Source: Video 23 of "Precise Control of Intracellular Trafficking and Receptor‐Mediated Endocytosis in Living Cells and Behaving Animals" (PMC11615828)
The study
The authors build a tool in which a chemical or light makes two protein tags bind each other, one tag on a chosen cargo and the other on a cytoskeletal track, and test what this does to transport in living cells and animals. Here the chemical is rapamycin, which links FKBP to FRB.

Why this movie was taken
It applies the tool to intraflagellar transport (IFT) in primary cilia of NIH3T3 mouse fibroblasts, serum-starved for 24 h to form cilia. Cells also express CFP-FRB-MAP4m (FRB on axonemal microtubules) and 5HT6-mCh (ciliary membrane); neither is shown as a separate colour. Left panel: mNeon-IFT88, without FKBP (control). Right panel: mNeon-FKBP-IFT88. Dark signal on a light background is the mNeon-tagged IFT88, an IFT component. According to the text both panels concern 100 nM rapamycin; the time of addition relative to the clock is not stated. Frames are 0.2 s apart, with a printed clock from 0.0 to 40.2 s. The length of the scale bar is not given for the movie.

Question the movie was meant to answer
How do IFT88 particles behave along the cilium over time in each panel, and do the two panels differ?

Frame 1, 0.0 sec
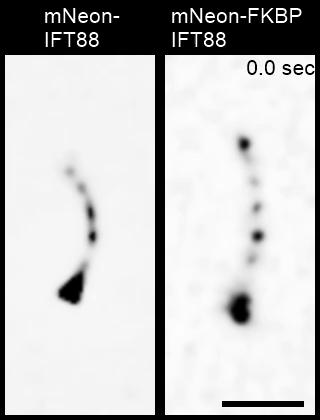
Each of these serum-starved fibroblasts has a primary cilium, a membrane-sheathed axoneme of microtubule doublets growing from a basal body. IFT88 belongs to the IFT-B complex, which assembles at the ciliary base into multi-protein trains. From other work, kinesin-2 carries trains to the tip, where they are remodelled, and dynein-2 brings them back, together moving cargo such as tubulin and some signalling proteins. The experiment asks what happens when that cargo is tied to its own track: rapamycin should bridge FKBP on IFT88 to FRB-MAP4m on the axoneme, opposing the motors, while IFT88 lacking FKBP should escape this tether.

At this moment IFT88 is distributed similarly in both cilia. A large pool sits at one end, most likely the base, where IFT proteins gather before entry, and discrete puncta, probably trains or clusters of them, are spaced along the shaft. The control carries two strong mid-shaft puncta and weaker ones distally. The FKBP cilium has a strong punctum at the far end, probably IFT88 at the tip, another strong one in the shaft and fainter ones between and below. FKBP-tagged IFT88 has therefore entered the cilium, but one frame cannot distinguish moving trains from tethered ones, nor show whether rapamycin has already acted.

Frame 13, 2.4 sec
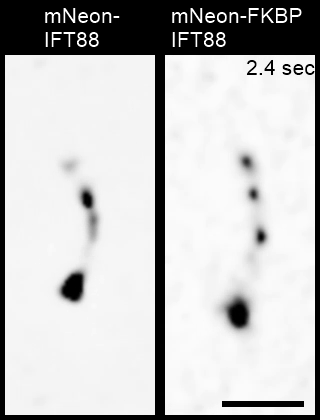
In the control cilium, IFT88 is being carried along the axoneme. A punctum separates from the basal pool, moves up to the proximal shaft and merges with the strong punctum there by about 1.2 s. A bright cluster then advances distally over the next 0.8 s and slows, leaving only a weak trail behind. This direction fits kinesin-2-driven anterograde trains, though merging hides which particle is which. The faint distal signal stays put.

FKBP-tagged IFT88 is carried outward too. A small punctum appears just distal to the strongest shaft punctum at 1.0 s, runs about a third of the cilium's length and joins the distal punctum by 2.2 s, as expected of a kinesin-2 train. A second punctum follows it and is partway along by 2.4 s. The distal punctum had dimmed and crept baseward, perhaps by slow dynein-2-driven return or bending of the distal cilium, and it brightens as the first train arrives. The strongest shaft punctum holds its position throughout. A tether to FRB-MAP4m would do this, but so would a natural pause, and the trains running distal to it show that FKBP-IFT88 is not generally held.

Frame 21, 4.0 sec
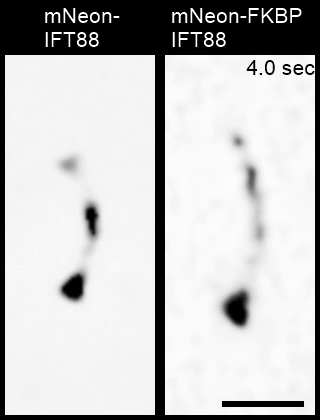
IFT88 is still being transported in both cilia, so the FKBP cilium is not arrested at this point. Its second outward punctum continues distally and joins the one nearer the tip by 2.8 s. A smaller punctum then splits off and reaches the far end by 3.8 s, while the larger remainder stays behind, shifts baseward and stretches in that direction. The anterograde steps fit kinesin-2 trains; the splitting may be overlapping trains separating.

The strong shaft punctum below stays in place but fades, partly recovers, then is weak by 4.0 s. IFT88 may be leaving it, or it may be drifting out of focus, and neither is what a firmly tethered cluster would be expected to do. No sign of rapamycin has appeared, and any tethering would have to be too sparse to hold the moving trains.

In the control, the cluster that had advanced turns back slowly, as expected of dynein-2-driven return. The weak trail below it condenses into a punctum, probably fed partly from the base, and the two merge by 3.8 s. The faint distal pool persists.

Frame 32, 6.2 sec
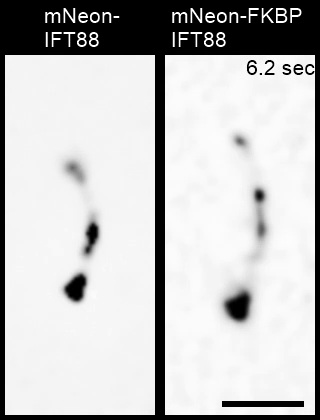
In the FKBP cilium, IFT88 makes a return run and then slows. The stretched cluster left below the tip gathers into a compact punctum that has moved baseward by about 4.2 s, as expected of a dynein-2-driven train. It pauses until about 5.0 s, then keeps creeping toward the base through 6.2 s, much more slowly than before. Weakly engaged motors or a crowded axoneme could slow it in this way, so the slowing need not mean a tether.

The shaft punctum below it remains near its earlier position and regains signal, so its fading at 4.0 s was probably fluctuation or focus rather than IFT88 leaving. Faint IFT88 shifts between the two puncta, and the tip signal dims and returns. No train clearly emerges from the basal pool.

Control IFT88 also progresses slowly: its merged cluster drifts baseward, and by 6.2 s a small punctum is resolved at its basal edge, either separating for return or arriving from the base. Its tip pool, faint until now, repeatedly condenses into a bright spot from about 5.0 s without a visible arriving train, so IFT88 may be gathering there or coming into focus. Slow movement alone does not distinguish the two cilia.

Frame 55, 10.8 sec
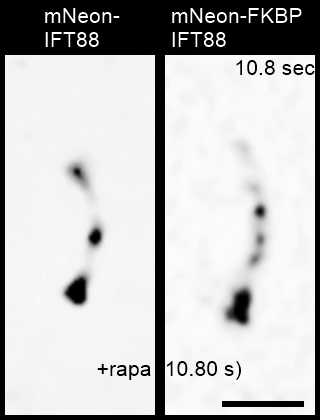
All the traffic so far is baseline: the "+rapa (10.80 s)" label first appears here, so rapamycin was evidently added now.

FKBP-tagged IFT88 is moving before the drug. The punctum creeping back from the distal cilium closes on the shaft punctum by about 7.2 s, the puncta there shift, merge and split, and IFT88 then appears closer to the base, as expected of dynein-2-driven return. A lower punctum is established in the proximal shaft by about 9.4 s and hardly moves afterwards. Above it, one punctum steps outward between 9.6 and 10.4 s and fades, while its neighbours shift only slightly. The tip holds little IFT88 by now, so the distal cilium had largely drained before the drug. The FKBP tag therefore does not itself abolish IFT, but clusters already pause in the shaft without rapamycin.

In the control, the small basal punctum joins the shaft cluster by 6.4 s, so it was probably arriving from the base. A train then leaves the cluster's distal side and runs to the tip between about 7.2 and 8.2 s, as expected of kinesin-2, and a fainter one sets out at 8.8 s. The tip pool strengthens. The cluster is a single, nearly stationary punctum by 10.8 s, so pausing occurs without FKBP. Rapamycin's effect must be judged from here onward.

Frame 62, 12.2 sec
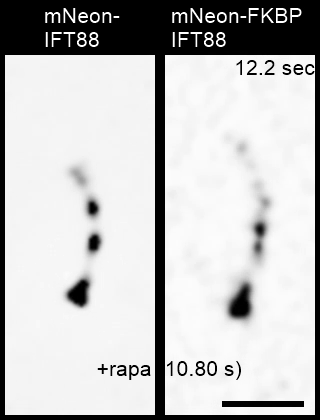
Control IFT88 now makes a clear return run from the tip. The tip pool splits at 11.2 s, and a compact punctum leaves its basal side and moves steadily toward the shaft punctum through 12.2 s, while the remaining tip signal weakens. This fits a turned-around train leaving under dynein-2, with the tip having supplied its IFT88. The shaft punctum below stays almost still, so one axoneme carries a moving and a paused cluster at once.

FKBP-tagged IFT88 has not locked in place 1.4 s after the rapamycin label. The upper shaft punctum fades as the lower one strengthens by 11.6 s, then the upper signal strengthens again slightly closer to the base. This could be slow return with IFT88 passing between clusters, or partly focus changes, since the basal pool changes shape too. Little arrest is expected yet: rapamycin must still enter the cell and link enough FKBP to FRB, which in other systems usually takes seconds to minutes.

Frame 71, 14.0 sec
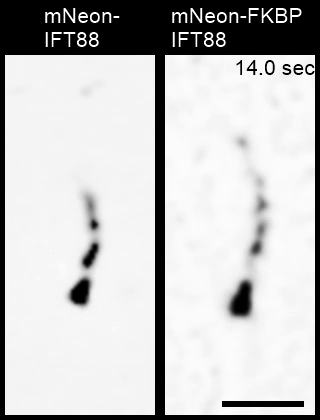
FKBP-tagged IFT88 makes no sustained run in this interval. From 12.4 s, two shaft clusters hold their positions and fainter spots flank them distally, mostly fluctuating in brightness rather than travelling. No train clearly crosses between them or leaves the basal pool. About 3 s after rapamycin, this could be the first FKBP-FRB links holding trains to the axoneme. However, the two clusters lie close to places where puncta already sat before the drug, and the shaft punctum then held still for longer than this, so tethering remains provisional.

The control provides the contrast, since its IFT88 keeps moving. Material from the tip travels baseward and joins the upper punctum by 12.8 s, emptying the tip. IFT88 then shifts further toward the base, as expected of dynein-2, while the previously paused lower cluster breaks up. By 14.0 s a strong elongated cluster fills the proximal shaft, where only faint signal lay at 13.6 s. It is probably a newly entering train supplied by the basal pool, although merging or refocusing could contribute. Rapamycin alone has therefore not stopped IFT.

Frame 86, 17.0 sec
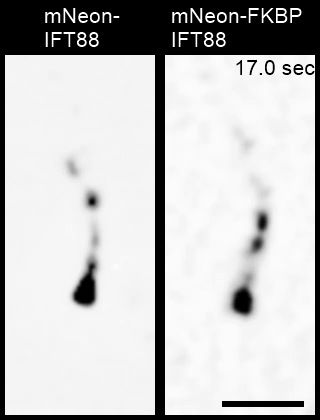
IFT88 in the control cilium continues cycling, with trains now moving outward about 6 s after the rapamycin label. The proximal cluster that appeared at 14.0 s moves up and merges with the punctum above it by 15.0 s. A compact punctum then emerges and runs to the tip by about 16.4 s, as expected of kinesin-2. The remaining cluster splits and loses signal; a punctum near the base is contiguous with the basal pool by 17.0 s, either returning or newly entering, while another strengthens in the distal shaft.

FKBP-tagged IFT88 moves far less but is not fixed. Its upper shaft cluster creeps outward from 14.4 to 16.2 s by about a tenth of the cilium's length, then settles back by 17.0 s, drawing closer to the lower cluster as it strengthens. The lower cluster shifts only slightly. A faint spot in the distal shaft slides slowly baseward from 14.6 to 16.0 s and is lost. These slow, short movements fit FKBP-FRB links that are forming but still let motors drag some IFT88, though weakly driven trains would look similar. The tip dims after 16.0 s without a visible return run, so the loss could reflect dispersal or defocus.

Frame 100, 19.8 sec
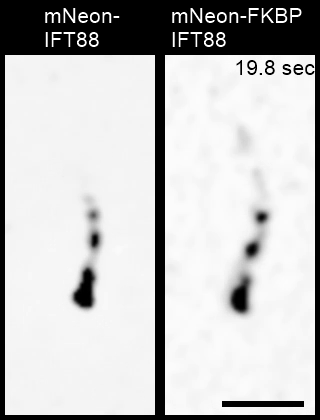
Control IFT88 is drifting back along the shaft about 9 s after the rapamycin label. The distal-shaft punctum slides slowly baseward from about 17.4 s, stretches by 19.0 s and is linked by a streak to the spot below, which has strengthened from 18.6 s. This fits dynein-2 handing IFT88 back from one shaft position to the next, though some of the lower spot's gain may come from the base. The tip punctum itself makes no clear run: it weakens and wavers, disappears briefly at 19.8 s and had still been present at 19.6 s. Some of the IFT88 delivered earlier is therefore lingering at the tip, with the rest dispersing or leaving as trains too dim to follow.

FKBP-tagged IFT88 remains in two shaft clusters. They nearly fuse around 17.6 s, the upper one dims at 18.4 s, and then both recover slightly farther apart and barely move from 18.8 to 19.8 s. Their earlier approach was therefore not lasting convergence. Small shifts without a sustained run fit FKBP-FRB links restraining trains while allowing some slippage or redistribution, although brief exchange between the clusters could be missed. The weak distal signal also fails to make a clear return run.

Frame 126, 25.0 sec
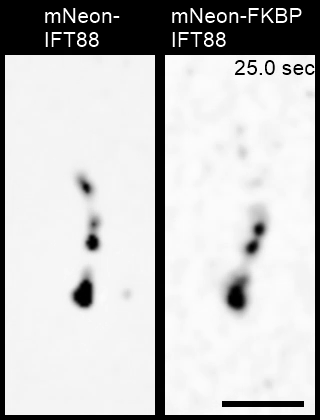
IFT88 in the control cilium is again travelling outward, about 14 s after the rapamycin label. The upper shaft signal stretches distally by 21.6 s and a faint punctum reaches the tip region by 22.4 s, as expected of a kinesin-2 train. A larger load follows. The lower shaft cluster, which had been paused, leaves its place at 22.2 s and advances, merging with the signal above it by about 23.0 s. A punctum resumes outward from there and is a strong elongated punctum near the tip by 25.0 s. From 23.8 s a punctum again occupies the lower shaft position, left behind or newly supplied from the basal pool, whose distal extension comes and goes. An untethered cluster can thus pause and then depart.

FKBP-tagged IFT88 stays in its two shaft clusters until about 24.2 s, with small shifts and changing brightness but no sustained run. By 25.0 s the upper cluster has stepped baseward, closing on the lower one, which scarcely moves. Dynein-2 may have pulled it past incomplete FKBP-FRB links, so the restraint looks strong but not rigid. The tip signal fades almost to background without a traceable return, leaving dispersal, bleaching or defocus possible. A weak spot appears in the distal shaft at 23.4 s and stays there, but no train is seen arriving to feed it.

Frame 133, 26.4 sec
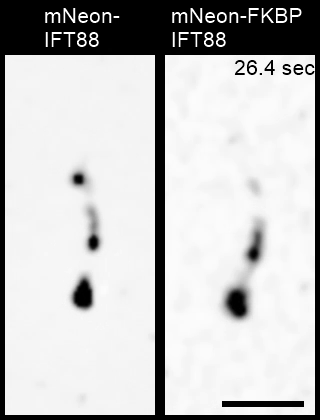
Control IFT88 keeps redistributing in the distal half of the cilium about 15 s after the rapamycin label, while a paused cluster sits below it. A mid-shaft punctum strengthens at 25.2 s, shifts distally by 25.6 s, then thins to a streak by 26.2 s as a compact punctum forms nearer the tip by 26.4 s. Kinesin-2 probably carried some of this IFT88 outward, although the distal punctum also slips back and forth, perhaps as trains arrive and turn around or as the tip bends. The lower shaft punctum barely moves, so a stationary cluster does not by itself show tethering.

FKBP-tagged IFT88 remains confined to the same shaft region. From 25.4 s its upper cluster weakens and blends into the lower one, leaving one elongated cluster, which suggests local slippage or blurring. The lower cluster moves slightly baseward, but the basal pool shifts by a similar amount, so the whole cilium probably moved. No train clearly leaves for the tip, still consistent with FKBP-FRB restraint.

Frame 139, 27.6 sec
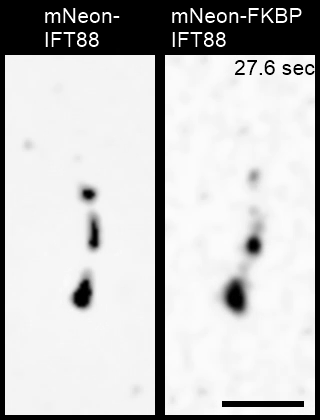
Control IFT88 has begun another return from the distal cilium about 17 s after the rapamycin label. The distal punctum wavers until 26.8 s, then resolves into two at 27.0 s. By 27.2 s most of the signal is in the baseward one and only a faint remnant is left distally, as expected if dynein-2 pulls a turned-around train away. It then slows, ending nearer the shaft cluster. That cluster gains signal distally as the streak above it condenses, briefly separates into two puncta and rejoins; returning IFT88 may be joining it, or overlapping trains may be shifting.

FKBP-tagged IFT88 stays essentially in place. Its elongated cluster becomes one compact punctum with a faint distal tail, suggesting local slippage or loss of the upper part. The punctum's small distal shift matches that of the basal pool, so the cilium itself probably moved. Weak distal signal flickers without a traceable run, so FKBP-FRB restraint remains likely, though dim trains could be missed.

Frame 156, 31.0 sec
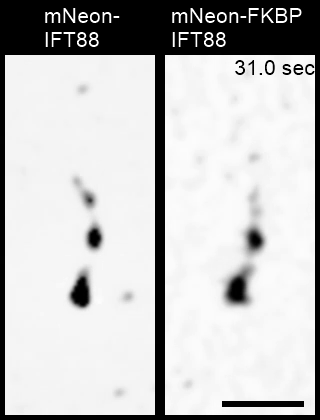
Control IFT88 keeps exchanging between the distal cilium and the shaft about 20 s after the rapamycin label. The distal punctum fades and stretches baseward, and by 28.8 s its signal reaches the shaft cluster, consistent with dynein-2-driven return. That IFT88 does not simply merge: a streak persists above the cluster until 29.8 s, then resolves by 30.4 s into a distal punctum and a second spot that joins the cluster by 31.0 s. Some IFT88 probably moved outward again on kinesin-2 while the rest continued baseward, but overlapping trains hide which is which. The lower cluster stays nearly fixed, again showing that untethered IFT88 can pause.

FKBP-tagged IFT88 remains held in a single shaft punctum that lengthens and rounds up without travelling. Faint signal repeatedly links it to the basal pool, so some entry is possible, but no discrete train crosses and the distal cilium stays weakly filled. Persistent FKBP-FRB tethering remains the best explanation, with dim, unbound IFT88 perhaps still exchanging.

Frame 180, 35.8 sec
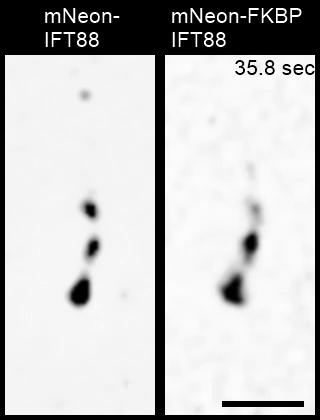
Control IFT88 is still exchanging along the axoneme about 25 s after the rapamycin label. A faint spot reaches the tip region by 31.6 s, turns back and joins the upper shaft punctum by 32.6 s, a short round trip consistent with kinesin-2 delivery and dynein-2 return. The upper punctum strengthens and draws close to the lower one by 34.2 s. At 34.6 s it breaks up: most signal lies in a lower, elongated cluster, while a faint spot is seen near the tip at 34.8 s. Signal then comes back down from there, brightening, so that by 35.8 s two puncta are resolved again, the lower one slightly closer to the base. Some IFT88 probably ran outward and back while the rest merged below, but overlapping trains or focus changes could mimic part of this.

FKBP-tagged IFT88 remains held at the same shaft position, with a weak spot beside it distally that also stays put. A faint bridge extends from the basal pool and reaches the shaft punctum by 33.4 s, then recedes, leaving a short tail below the punctum. Some IFT88 is probably still entering, but none clearly continues distally. This fits FKBP-FRB tethering that blocks onward transport more than entry, though blurring could contribute to the bridge.

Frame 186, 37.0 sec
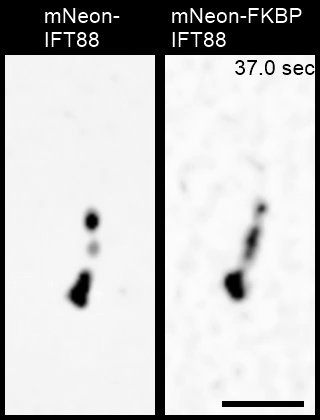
Control IFT88 is now draining baseward about 26 s after the rapamycin label, so the pause of its lower shaft cluster was reversible. The upper punctum moves slowly and fairly steadily toward the base. The lower one stretches baseward at 36.2 s, briefly becomes compact again, and is only a faint spot by 37.0 s. Meanwhile signal bridges it to the basal pool, which ends up extended distally. This fits dynein-2 returning IFT88 to the base, although a new train entering there, or defocus of the lower punctum, could contribute.

FKBP-tagged IFT88 makes no comparable run. Its shaft punctum keeps its position but spreads along the axoneme into a weaker, elongated cluster by 37.0 s, while the spot distal to it sharpens in place. Local slippage or a little outward leakage could redistribute IFT88 this way, as could a focus change. FKBP-FRB tethering probably still restrains it over longer distances.

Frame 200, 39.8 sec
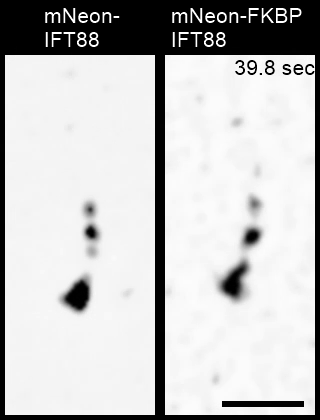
Control IFT88 is still redistributing about 29 s after the rapamycin label. The faint lower spot brightens again by 37.6 s, so not all of it had drained to the base. It and the upper punctum fuse into one elongated cluster by 38.0 s, which splits by 38.4 s, leaving most signal in the lower punctum. The upper one then slides baseward and slows, as expected of dynein-2-driven return, while the lower one stays put and fades. Faint signal trailing distally resolves into a third spot by 39.8 s, either a following train or one moving outward.

FKBP-tagged IFT88 shows local exchange without long-range transport. Its spread cluster is compact again at the same place by 37.4 s, so the earlier spreading was not sustained leakage outward. A small spot below it becomes continuous with the basal pool, either slipping back or newly entering. The distal spot spreads and dims after 37.2 s, and by 37.8 s a second blob lies just above the main punctum, perhaps by a short baseward slip; a weak spot is back at the old distal place by 39.0 s. The main punctum barely moves. This sustained contrast with the control supports FKBP-FRB tethering of IFT88 to the axoneme, though with one cilium per condition and pauses before the drug, it is not proof.

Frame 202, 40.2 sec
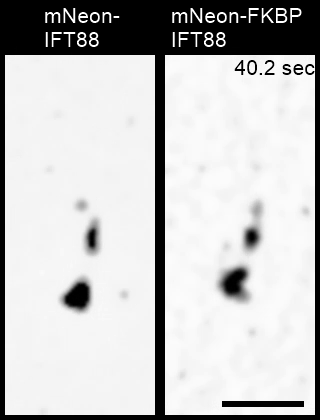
Control IFT88 is still on the move as the movie ends, about 29 s after the rapamycin label. The distal spot left ambiguous at 39.8 s closes on the strong punctum and merges with it by 40.0 s. By 40.2 s the combined signal has lengthened baseward over the faint lower spot. The distal spot was therefore more likely a following train returning on dynein-2 than one moving outward. A weak spot reappears distally, perhaps IFT88 left behind, but it lies slightly off the axoneme's line and may be background.

FKBP-tagged IFT88 stays put: its main punctum holds position, the distal spot only flickers, and the basal pool's extension shortens without sending a train up the shaft.

Overall, untethered IFT88 pauses but keeps resuming travel in both directions. FKBP-IFT88, mobile before rapamycin, makes only short, slow movements from a few seconds after it and becomes nearly immobile by about 27 s. FKBP-FRB anchoring to the axoneme probably explains this gradual arrest, with some local slippage. Even so, the shaft positions where it is held were already occupied before the drug, and its distal cilium had largely drained by then, so one cilium per condition cannot exclude chance pausing or missed dim trains.

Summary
IFT88 travels in multi-protein trains. In other work, kinesin-2 carries these from the ciliary base to the tip and dynein-2 brings them back. Rapamycin should tie FKBP-IFT88 to FRB-MAP4m on the axoneme, against both motors.

Until 10.8 s, when the rapamycin label appears, IFT88 moved in both cilia. FKBP-IFT88 ran distally (1.0-2.2 and 1.8-2.8 s) and crept back from the distal cilium (about 3.8-7.2 s), while one shaft punctum stayed put; a control train ran to the tip (7.2-8.2 s). Afterwards control IFT88 kept cycling: it returned from the tip (11.2-12.8 s), moved out again (15.0-16.4 s), drifted back along the shaft (17.4-19.4 s), went out once more (22.2-25.0 s), and then exchanged and drained baseward until the end. Individual clusters paused for seconds but later moved on.

From about 12.4 s FKBP-IFT88 stayed largely in two shaft clusters, near places occupied before the drug. The upper one crept outward and back (14.4-17.0 s) and stepped baseward around 25.0 s; from about 27 s a single main punctum remained, fixed relative to the base until 40.2 s. Its distal cilium, largely drained before rapamycin, held only weak signal.

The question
Control IFT88 moves in both directions, with pauses, before and after rapamycin. FKBP-IFT88 also moves before the drug, then makes only short, slow shifts and becomes nearly immobile over the next 15 s or so. The panels therefore differ, as expected if FKBP-FRB links anchor trains to the axoneme.

The movie answers partly: the difference in behaviour is fairly clear, its cause less so. The best evidence is the FKBP outward run at 1.0-2.2 s, the control's return at 11.2-12.8 s and outward runs at 15.0-16.4 and 22.2-25.0 s, and the FKBP punctum at 27-40.2 s. There is one cilium per condition, pausing at the same shaft positions and distal draining precede the drug, merging hides identities, and dim trains could be missed.

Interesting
1. Control IFT88 repeatedly gathers at nearly the same shaft position (10.8, 19.8, 31.0 and 40.2 s), and the FKBP cilium had such a place before rapamycin. This could be a preferred pausing site, such as a change in doublet structure or a bend, or just overlapping trains. Confidence is low to moderate. Kymographs from many cilia, with correlative electron tomography, would test it.

2. Restrained FKBP-IFT88 still slips, outward at 14.4-16.2 s and baseward near 25.0 s, and slips less with time. Motors may drag trains past sparse links until more links form, though focus may contribute. Confidence is low. Varying FRB-MAP4m level or inhibiting dynein, while tracking against an axoneme marker, would help.

3. The basal pool persists and sometimes bridges to the held punctum (33.4 s), while distal signal stays low. Entry may continue when onward delivery is blocked, but bleaching or blur could mimic this. The FKBP distal signal was already falling before the drug, and the control's distal cilium is also almost empty by the end, so distal loss alone does not show tethering. Confidence is low. Photobleaching the shaft and measuring recovery from the base, with and without rapamycin, would separate these.

